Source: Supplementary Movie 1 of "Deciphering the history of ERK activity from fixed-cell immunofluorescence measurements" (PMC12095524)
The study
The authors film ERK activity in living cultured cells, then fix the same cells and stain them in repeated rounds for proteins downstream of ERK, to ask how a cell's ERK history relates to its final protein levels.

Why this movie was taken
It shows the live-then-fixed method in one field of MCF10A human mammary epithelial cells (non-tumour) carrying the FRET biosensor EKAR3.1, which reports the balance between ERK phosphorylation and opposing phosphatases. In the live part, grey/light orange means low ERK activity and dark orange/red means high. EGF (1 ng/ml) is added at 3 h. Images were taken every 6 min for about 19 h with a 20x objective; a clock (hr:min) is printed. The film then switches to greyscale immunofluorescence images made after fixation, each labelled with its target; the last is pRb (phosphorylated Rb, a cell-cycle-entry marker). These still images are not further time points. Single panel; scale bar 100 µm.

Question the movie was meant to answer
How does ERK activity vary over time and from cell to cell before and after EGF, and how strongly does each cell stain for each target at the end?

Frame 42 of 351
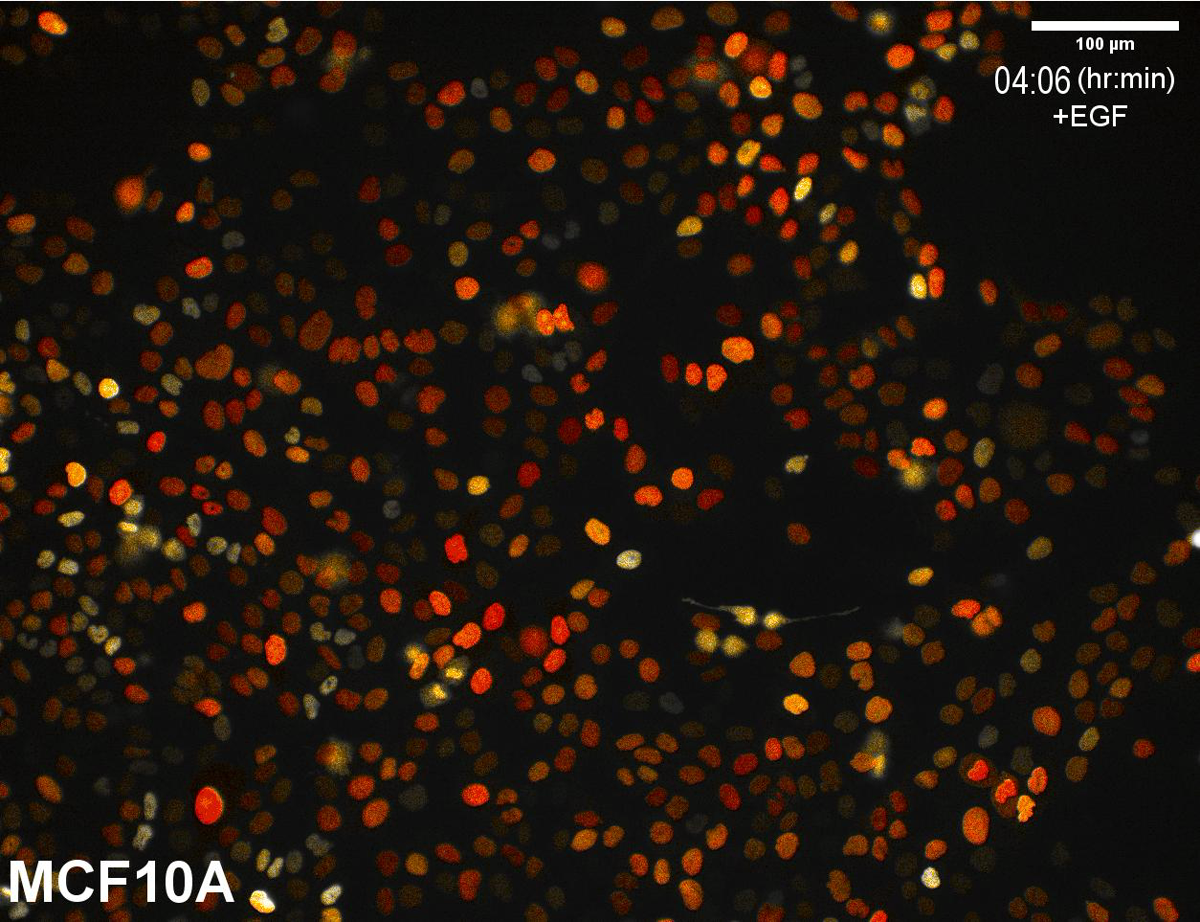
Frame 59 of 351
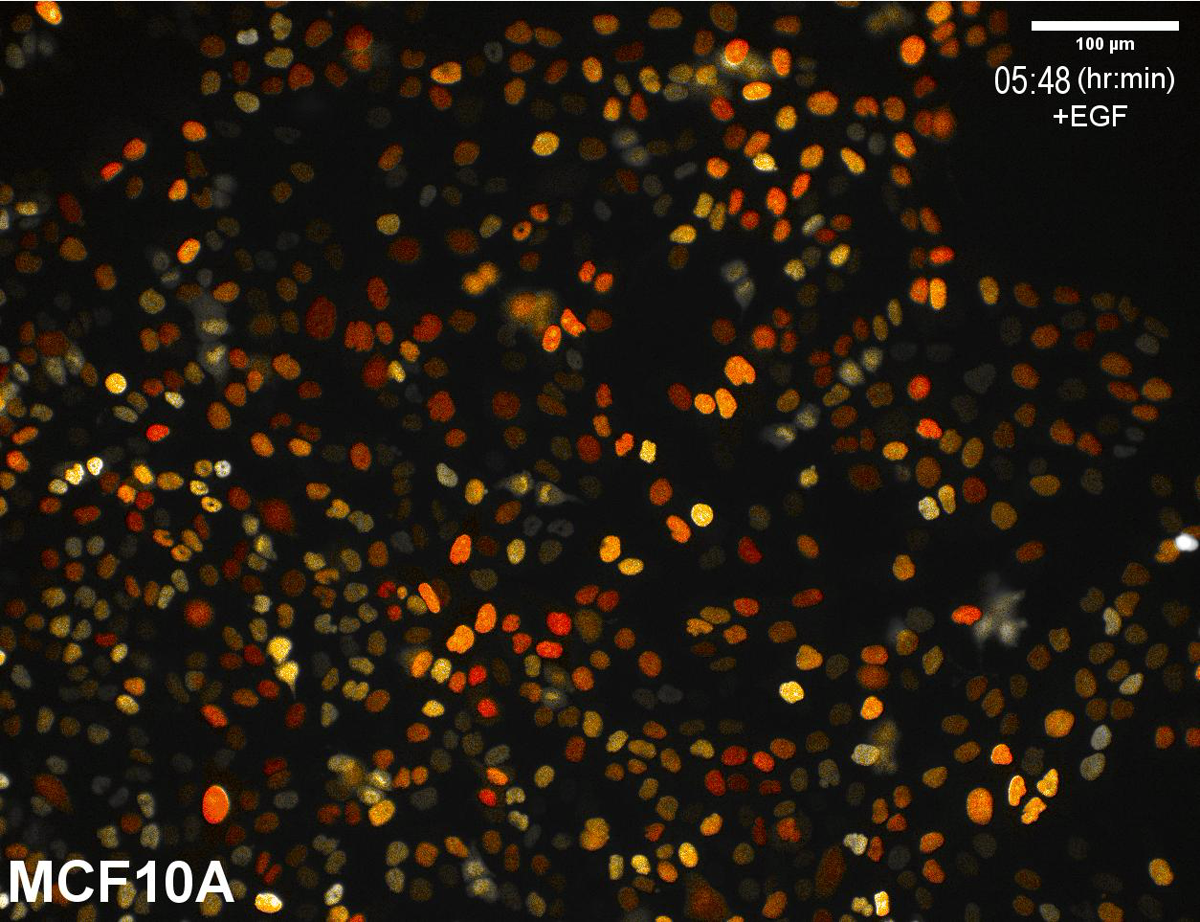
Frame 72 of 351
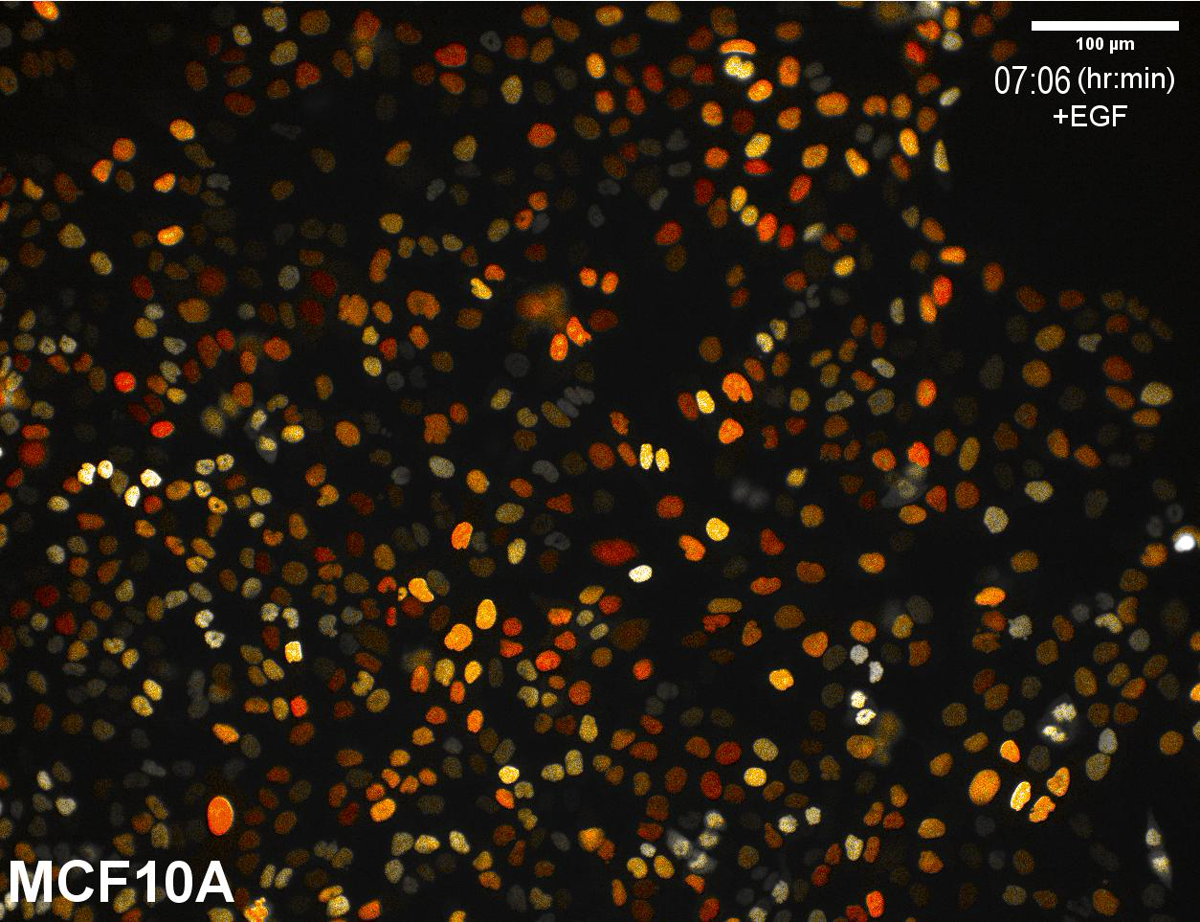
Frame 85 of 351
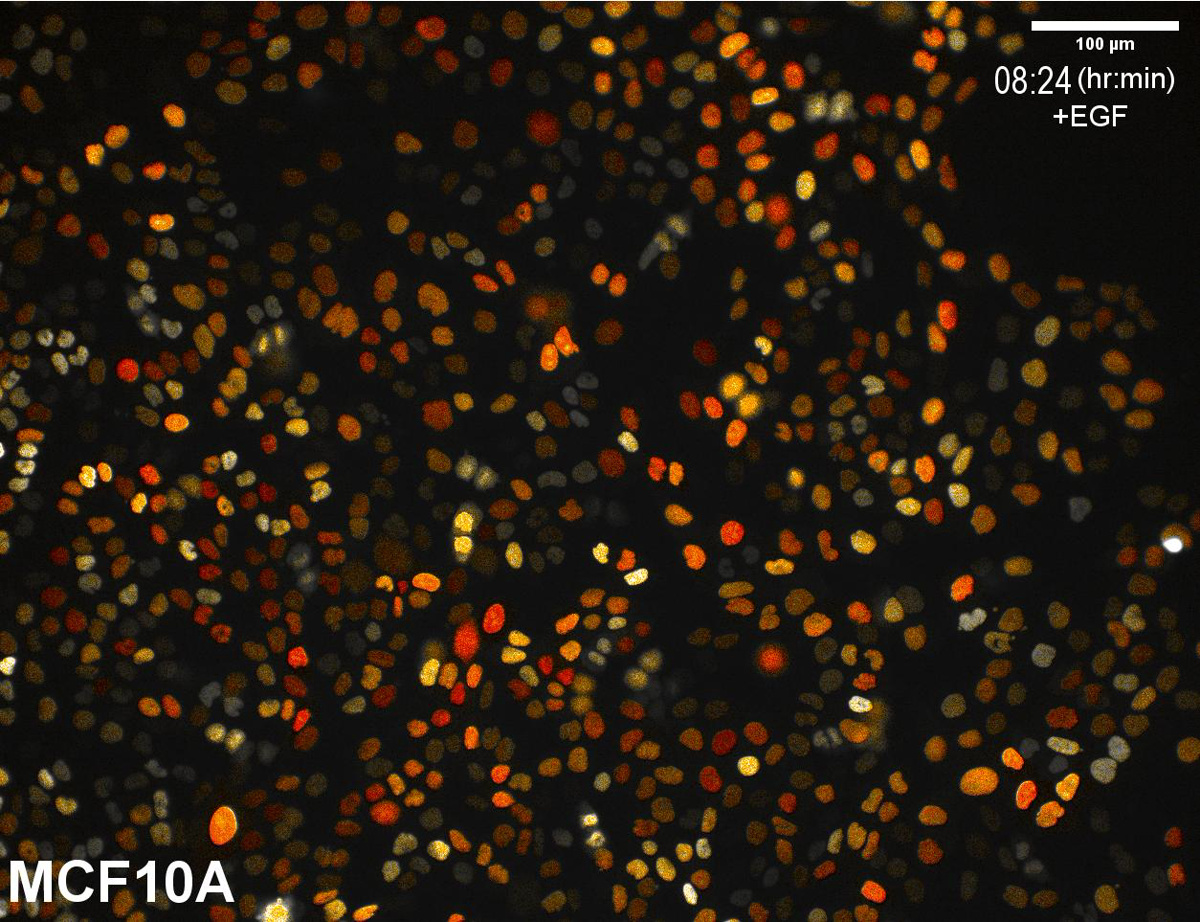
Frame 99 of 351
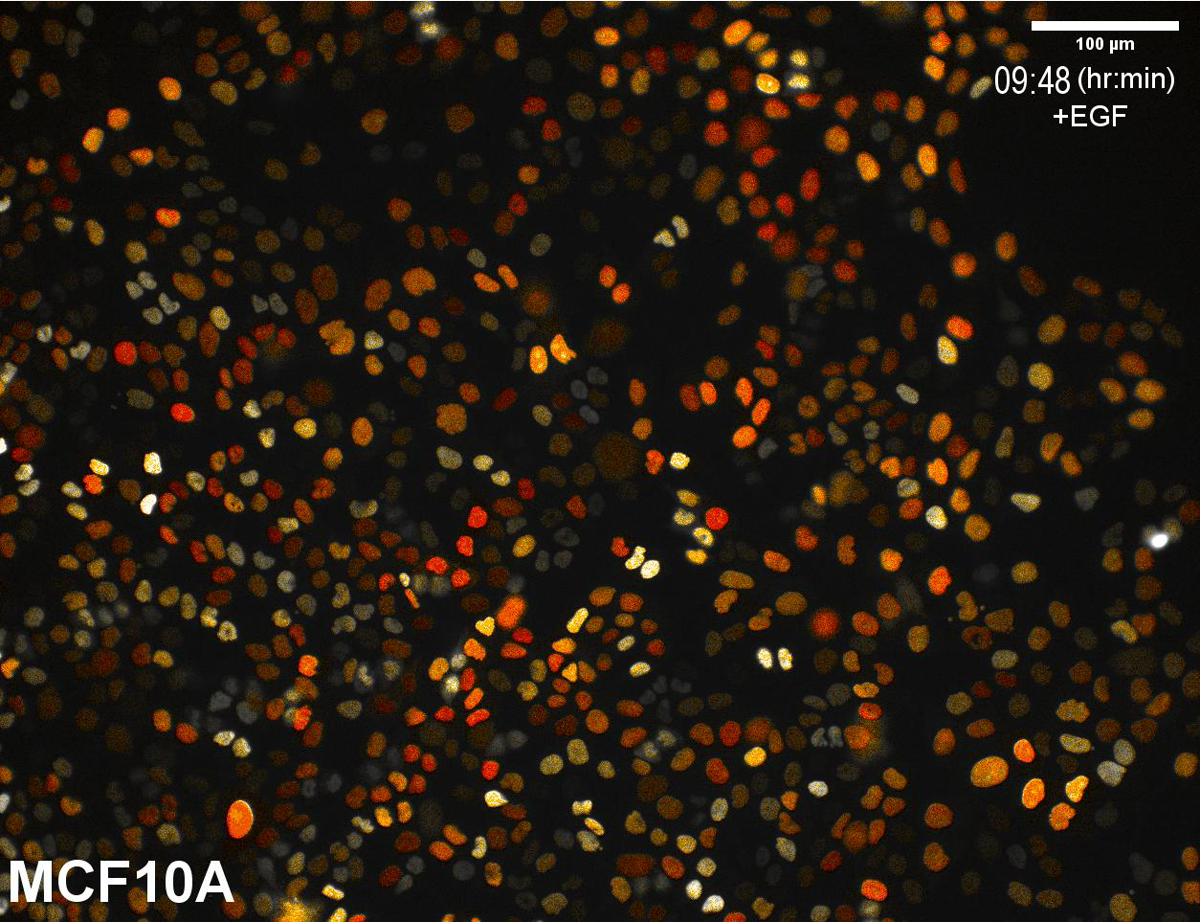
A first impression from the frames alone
Newborn cells restart ERK signalling after a characteristic delay, and sisters restart together. Although EGF is constantly present, daughters start as low-reading pairs and most become high about 30-50 min later (median about 42 min over about 100 divisions in the notes), sisters usually within 12 min of each other. Four daughters of two neighbouring mothers came on within about 12 min. A minority wait for hours, yet one late pair still switched within about 18 min of each other after some two hours. This looks like an inherited switch-like timer rather than gradual recovery. Mitotic changes in receptor trafficking and phosphatases are known in general; their role here is inference.

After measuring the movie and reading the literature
Newborn sister cells restart ERK signalling together
In one film of human breast cells kept in EGF, most newborn cells read low for ERK activity and then switched on abruptly about 37 minutes later, and 83% of sister pairs switched within 12 minutes of each other, against 61% of unrelated newborns.

Two things first. The reporter is partly CDK-sensitive and no CDK-insensitive control exists in these files. And my test for a short refractory window came out mixed.

When an MCF10A cell divides here, its daughters appear as a yellow-white pair, a low ERK reading, and about half an hour later each turns red, usually within one or two frames. Hue was decoded in 314 divisions. For 471 of 488 daughters born well after EGF the median delay was 36 min, IQR 30-42. The first reader saw this correctly.

Is it ERK? Mothers look red in mitosis even without EGF, so their colour says little. The daughters' rise is different: of 39 onsets in early-born daughters, 37 came at or after EGF. CDK loss, nuclear re-import and flattening happen without EGF too, so cannot alone produce the rise. A549 daughters mostly stayed low until about EGF. In HCC827 about 10 of 15 divisions, by eye, restarted mostly before EGF, as its mutant EGFR might explain.

Sisters agree more than age requires: 83% of 230 pairs within 12 min against 61% of unrelated newborns. Re-timed on the mother's signal loss, the median gap was 4 min, and r = 0.79 in the 187 pairs without a late cell; near newborns gave 0.05-0.23. But 10% of pairs differ by over 40 min, and 26 of 40 pairs with a late cell are discordant.

A dedicated inherited timer is poorly supported. Delays were about 20 min near the EGF peak, up to 45 later, then 37. Ordinary lows between pulses last about 42 min, and newborn variation is only modestly smaller (CV 0.70 against 0.87). I infer that mitosis resets the ordinary pulse generator. Cells born at EGF addition responded slowly (0 of 8 within 12 min, against 23 of 39 born much earlier), but so did daughters already 30-72 min old (0 of 8), so a short refractory window is not established. Why sisters agree is untested: inheritance, an open bridge, or contact.

The source text and Figs 1, 2 and 5 do not report this; Figs 3, 4, 6 and 7 were not opened. The principle is known: 'mitotic erasure' in embryos includes reactivation in 5-45 min, correlated sisters and ligand-dependent speed. What is new is the human EGF case, abrupt onset, and sister timing against matched newborns. Next: a CDK-insensitive reporter, with EGF stepped on at known ages after anaphase.

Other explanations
1. CDK1 cross-reactivity alone. FOR: red mothers, sharp drop at anaphase. AGAINST: 37 of 39 early-born onsets came at or after EGF. 5% as full account; likely for much of the mother's signal. ERK state inside mitosis is unreadable here.
2. Optical artefact: rounding, halo, cytoplasmic sensor, re-import. FOR: newborns are blurred with grey halos for several frames. AGAINST: nuclei are sharp and still yellow before switching; MCF10A before EGF and A549 mostly stay low after flattening. 5%; depth of the first 2-3 frames may be affected.
3. Shared birth-time error. AGAINST: re-timing left r = 0.79; the offset correlates weakly with delay (rho -0.18). Not fully removable because sisters share one zero, but the 83% against 61% comparison also rests on it. 10%.
4. Local paracrine waves or contact. FOR: the source describes locally synchronised bursts; neighbour correlations of 0.23 and 0.21 appear in two of three near bins. AGAINST: 0.05 in the bin between; sisters far closer. Only 20 near pairs, and adjacent interphase pairs were not tested. 20% as main cause of sister agreement.
5. Open cytoplasmic bridge before abscission. Fits agreement that fades; not tested. 30% as contributor.

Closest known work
Nearest: PMC7615346 (opened in passages; Wilcockson 2023). Same: ERK is off around mitosis ('mitotic erasure'), daughters start low and reactivate in 5-45 min, sisters correlate positively, ligand-rich cells restart faster; shown with a CDK1-insensitive reporter and pERK staining. Differs: zebrafish and Drosophila embryos (Fgf measured in zebrafish); variable reactivation, and sister correlation attributed to shared time course. Left as new: the human epithelial/EGF case, abrupt switching, and sister gaps measured against unrelated newborns of matched birth time. Our delays are not narrower overall (5-95% 24-120 min).
PMC9613772 (opened in passages): MCF10A ERK/Akt and division; no restart delay in the passages read.
PMC6315415 (abstract only): EGFR endocytosis differs in mitosis; candidate mechanism only.
PMC8175085 (listing only): endothelial Erk imaging; not opened.
PMC12095524 is the source.

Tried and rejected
The first tracker gave many short fragments (median 9 frames), so daughters were chained across gaps; 12 of 488 lost before an onset. Loose division criteria gave 732 candidates with nuclear-shape splits, hence classifier and montages. Brighter cells switch slightly earlier (rho -0.31), so dimness may bias delay; sister gap is unrelated to brightness (rho 0.09, p = 0.23). Local density: rho 0.13, p = 0.06. A track check of 14 pairs mostly showed real lateness, but some were dim, with gaps, and one daughter with a brief partial rise at the usual time was scored late (f87, 143 min). HCC827 detection gave 382 candidates, many false, so by eye only. A short refractory window, claimed in my first draft, was withdrawn: daughters born in frames 19-26 contradict a simple age rule. The interphase comparison may contain older daughters.

